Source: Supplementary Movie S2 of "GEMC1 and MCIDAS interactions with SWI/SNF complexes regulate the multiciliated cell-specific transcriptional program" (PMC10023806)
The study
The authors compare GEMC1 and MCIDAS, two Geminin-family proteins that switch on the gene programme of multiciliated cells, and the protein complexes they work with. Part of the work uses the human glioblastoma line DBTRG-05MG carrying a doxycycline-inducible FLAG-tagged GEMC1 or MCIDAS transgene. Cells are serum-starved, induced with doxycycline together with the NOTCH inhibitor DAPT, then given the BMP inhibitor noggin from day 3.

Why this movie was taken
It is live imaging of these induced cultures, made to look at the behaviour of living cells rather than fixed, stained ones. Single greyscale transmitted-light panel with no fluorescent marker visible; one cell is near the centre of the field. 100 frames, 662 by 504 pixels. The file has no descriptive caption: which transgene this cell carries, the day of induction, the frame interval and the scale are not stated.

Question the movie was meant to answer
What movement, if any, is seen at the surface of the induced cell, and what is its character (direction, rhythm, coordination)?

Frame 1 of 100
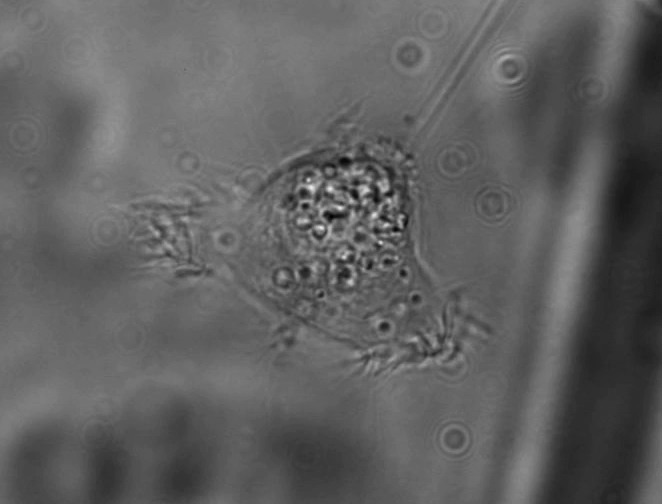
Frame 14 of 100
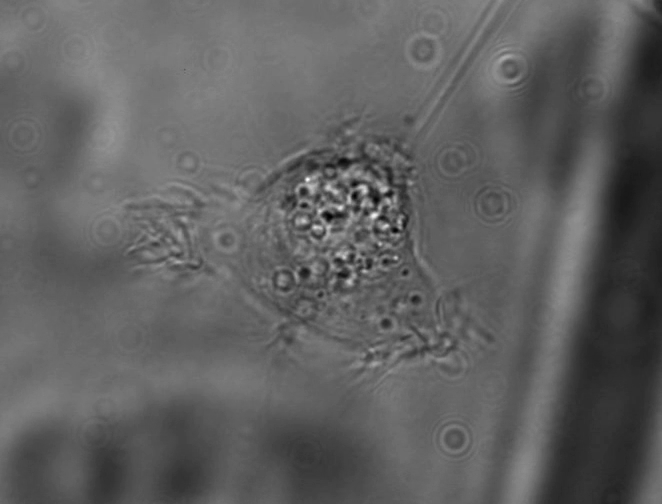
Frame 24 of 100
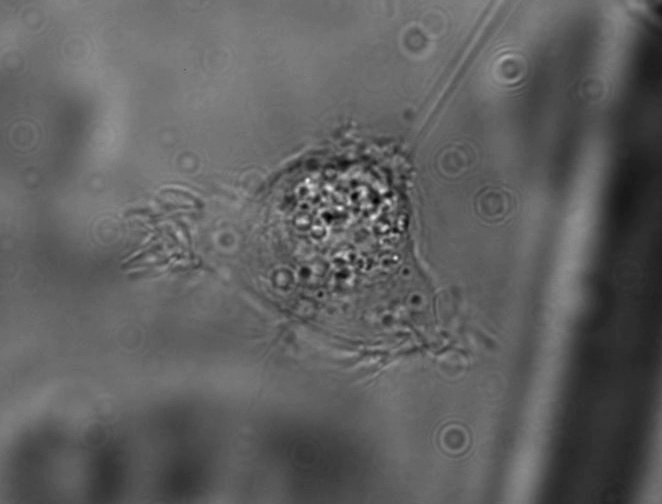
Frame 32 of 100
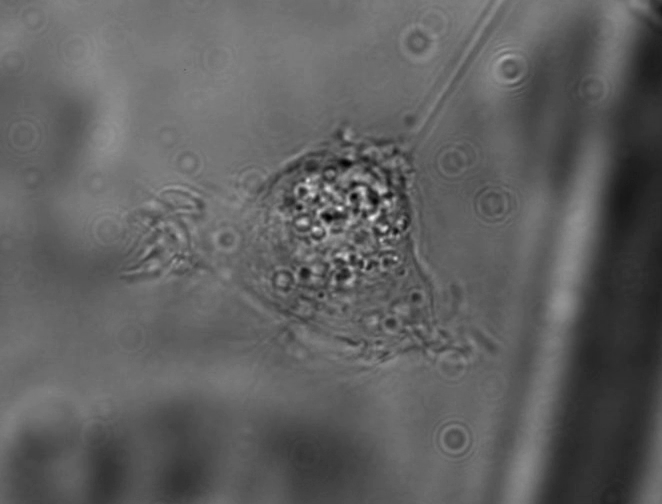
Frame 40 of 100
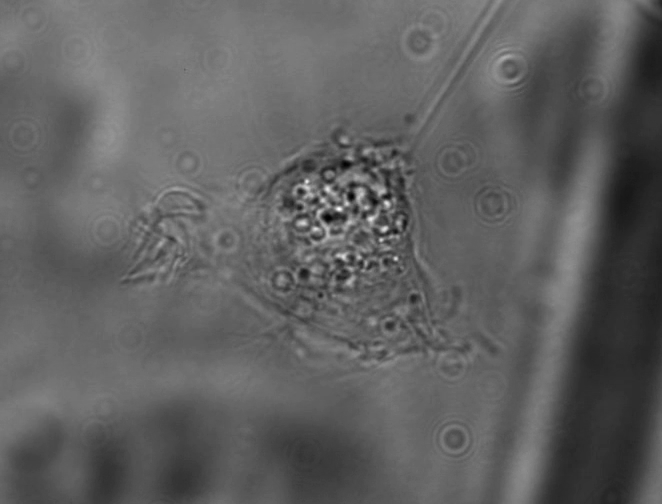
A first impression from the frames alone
Free-particle jitter may act as a built-in clock, suggesting the sweep takes seconds or less rather than minutes. The frame interval is missing, so the notes call the motion slow only from frame to frame. In the frames, the free particle shifts by a visible fraction of its blurred diameter within a few frames, while the cell outline, the long process and most larger vesicle positions barely change over 100 frames. From established physics, a free particle of roughly micron size in watery medium diffuses about its own diameter in about a second to a few seconds, and vesicles and margins of living cells usually rearrange visibly over minutes. I infer that the whole movie probably lasts seconds or at most tens of seconds. The one-way sweep could then be one stroke, or part of a low-frequency beat, sampled finely. Such speed would favour axonemal bending over filopodial growth or pivoting. The estimate depends on the unknown scale, particle size, flow and focus.

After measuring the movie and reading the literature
Drifting speck suggests the movie lasts seconds
One freely jiggling speck beside one cell implies that this untimed movie most likely lasts seconds to tens of seconds; in that time one tuft of surface hairs swings about 80 degrees without a repeated beat, and what drives it is untested.

Some tests the claim needs cannot be run: there is no frame interval, scale, bead, ciliary label, inhibitor or uninduced control. What follows is a time bound from one particle in one of two movies, and a description of one cell.

Surface shafts swinging through 80 degrees mean different things over five seconds and over five minutes. The first reader proposed that a floating speck could supply the time. It can, loosely. The speck was followed through all 100 frames and its squared displacement grows in proportion to time, equally in x and y. D is 2.46 px^2 per frame and is stable in halves and thirds. Static rings hardly move, and pasted particles of known motion are recovered. Against this, it drifts right after frame 55 (0.57 +/- 0.27 px per frame), and three defocused specks drift left, so fluid flows at other depths. Removing the drift barely alters D.

Scale and size had to be inferred. With plausible values the movie lasts about 1-23 s, or up to 70 s near a wall; the extreme corner is about seven minutes. Intervals of ten seconds would need a particle hundreds of pixels wide, or over a hundred near a wall, against a 34 px ring. Seconds to tens of seconds is the best reading. S1 does not replicate it: no usable free particle was found there.

The contrast with a still cell is overstated. The cell body shifts nearly 7 px and vesicle texture keeps only 0.45 of its correlation by the end.

The left tuft turns about 68 degrees by frame 43, then slows and wavers. The lower right tuft behaves differently: its axis changes by 30 degrees and comes back. So the one-way sweep is seen in one of two tufts, and one out-and-back excursion is not a rhythm. Flow spectra show no dominant beat peak.

At the likely time base the left tuft turns faster than the 0.37 degrees per second average of filopodia on glass, but slower than the 1.2 rad/s quoted for macrophages, so speed does not tell cilia from filopodia. Its motion runs against the leftward flow, whereas the lower right tuft moves with flow and cell. Passive carrying, filopodia and weak axonemal bending all remain open, with passive motion favoured.

The paper says these movies showed no beating and that the cilia appear non-motile. The measurements agree that no sustained beat is seen. What is left as new is small: a probable time base, and a record that some shafts are not still. The step from fast to axonemal is not supported.

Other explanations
TIME BASE
1. Time-lapse with intervals of many seconds (about 3%). FOR: tufts, edge and vesicles change. AGAINST: impossible particle size.
2. Large or near-wall particle, 1-5 min in total (about 15%). FOR: defocus hides size and height. AGAINST: needs large scale, large size and hindrance together.
3. Stirred particle (about 10%). FOR: three defocused specks drift left at about 3-4 px/frame; this speck drifts right after frame 55. AGAINST: drift-free D is 2.3-2.4. Stirring would inflate D, so the true time would be shorter.
DRIVER OF THE SWEEP (not tested; probabilities are judgement)
4. Passive cilia or shafts moved by cell-edge shift, flow or contact (about 45%). FOR: the body shifts about 6.6 px; bulk flow; the lower right tuft moves left, with the flow and the cell (-4.2, -7.0 px); the paper calls the cilia non-motile. AGAINST: the left tuft moves right and down, against the flow in x, 1 of 2 tufts.
5. Filopodia or retraction fibres (about 30%). FOR: they sit at cell corners with no marker; filopodia sweep and coil. AGAINST: typical tip rate is 0.37 deg/s on glass, so 80 degrees would need about 216 s; but 1.2 rad/s is quoted for macrophages, so speed does not decide.
6. Slow axonemal bending (about 20%). FOR: arches and hairpins seen by eye; the lower right tuft axis goes out and back once. AGAINST: one excursion is not rhythm; no dominant beat peak in flow spectra; paper reports no beating.
7. Aliased fast beating (about 3%). AGAINST: smooth shaft positions between frames.

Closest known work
Nearest: PMC10023806 (opened), the same movies, no beating. New here: only a time bound for S2 and a measured slow 80-degree turn in 1 tuft.
PMC8960877 (opened, passages): filopodia sweep, bend and coil; 0.37 deg/s on glass, 1.2 rad/s quoted for macrophages. Differs: labelled actin, known time, other cells.
PMC7105448 (opened, passages): primary cilium tips fluctuate through heat and actomyosin-driven basal body motion. Differs: single trapped cilia.
PMC6098136 (opened, passages): Multicilin plus activated E2f4 makes multiple cilia with motile-cilia proteins in fibroblasts; no beating or video passage found by word search.
PMC12796355 (opened by word search, no match).
PMC11312401 (abstract only): isolated tracheal cilia beat at 3-15 Hz.
Searches for a Brownian clock returned general diffusion work, none on this system; the method is textbook physics.

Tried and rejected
Stage shake and tracking noise. Other specks as second clocks: caged or drifting. S1 ring tracking locked on to a bright edge object and is not used. S1 rod orientation is unreliable and is not used as replication. First background-shift test gave exact zeros on smooth regions and was replaced by a gradient estimate. Power spectrum reaches a compression floor near 0.25 cycles/px, so gives no firm scale. My earlier wording 'no return stroke' for the cell was too wide: the lower right tuft axis returns to its start. File metadata were not available.

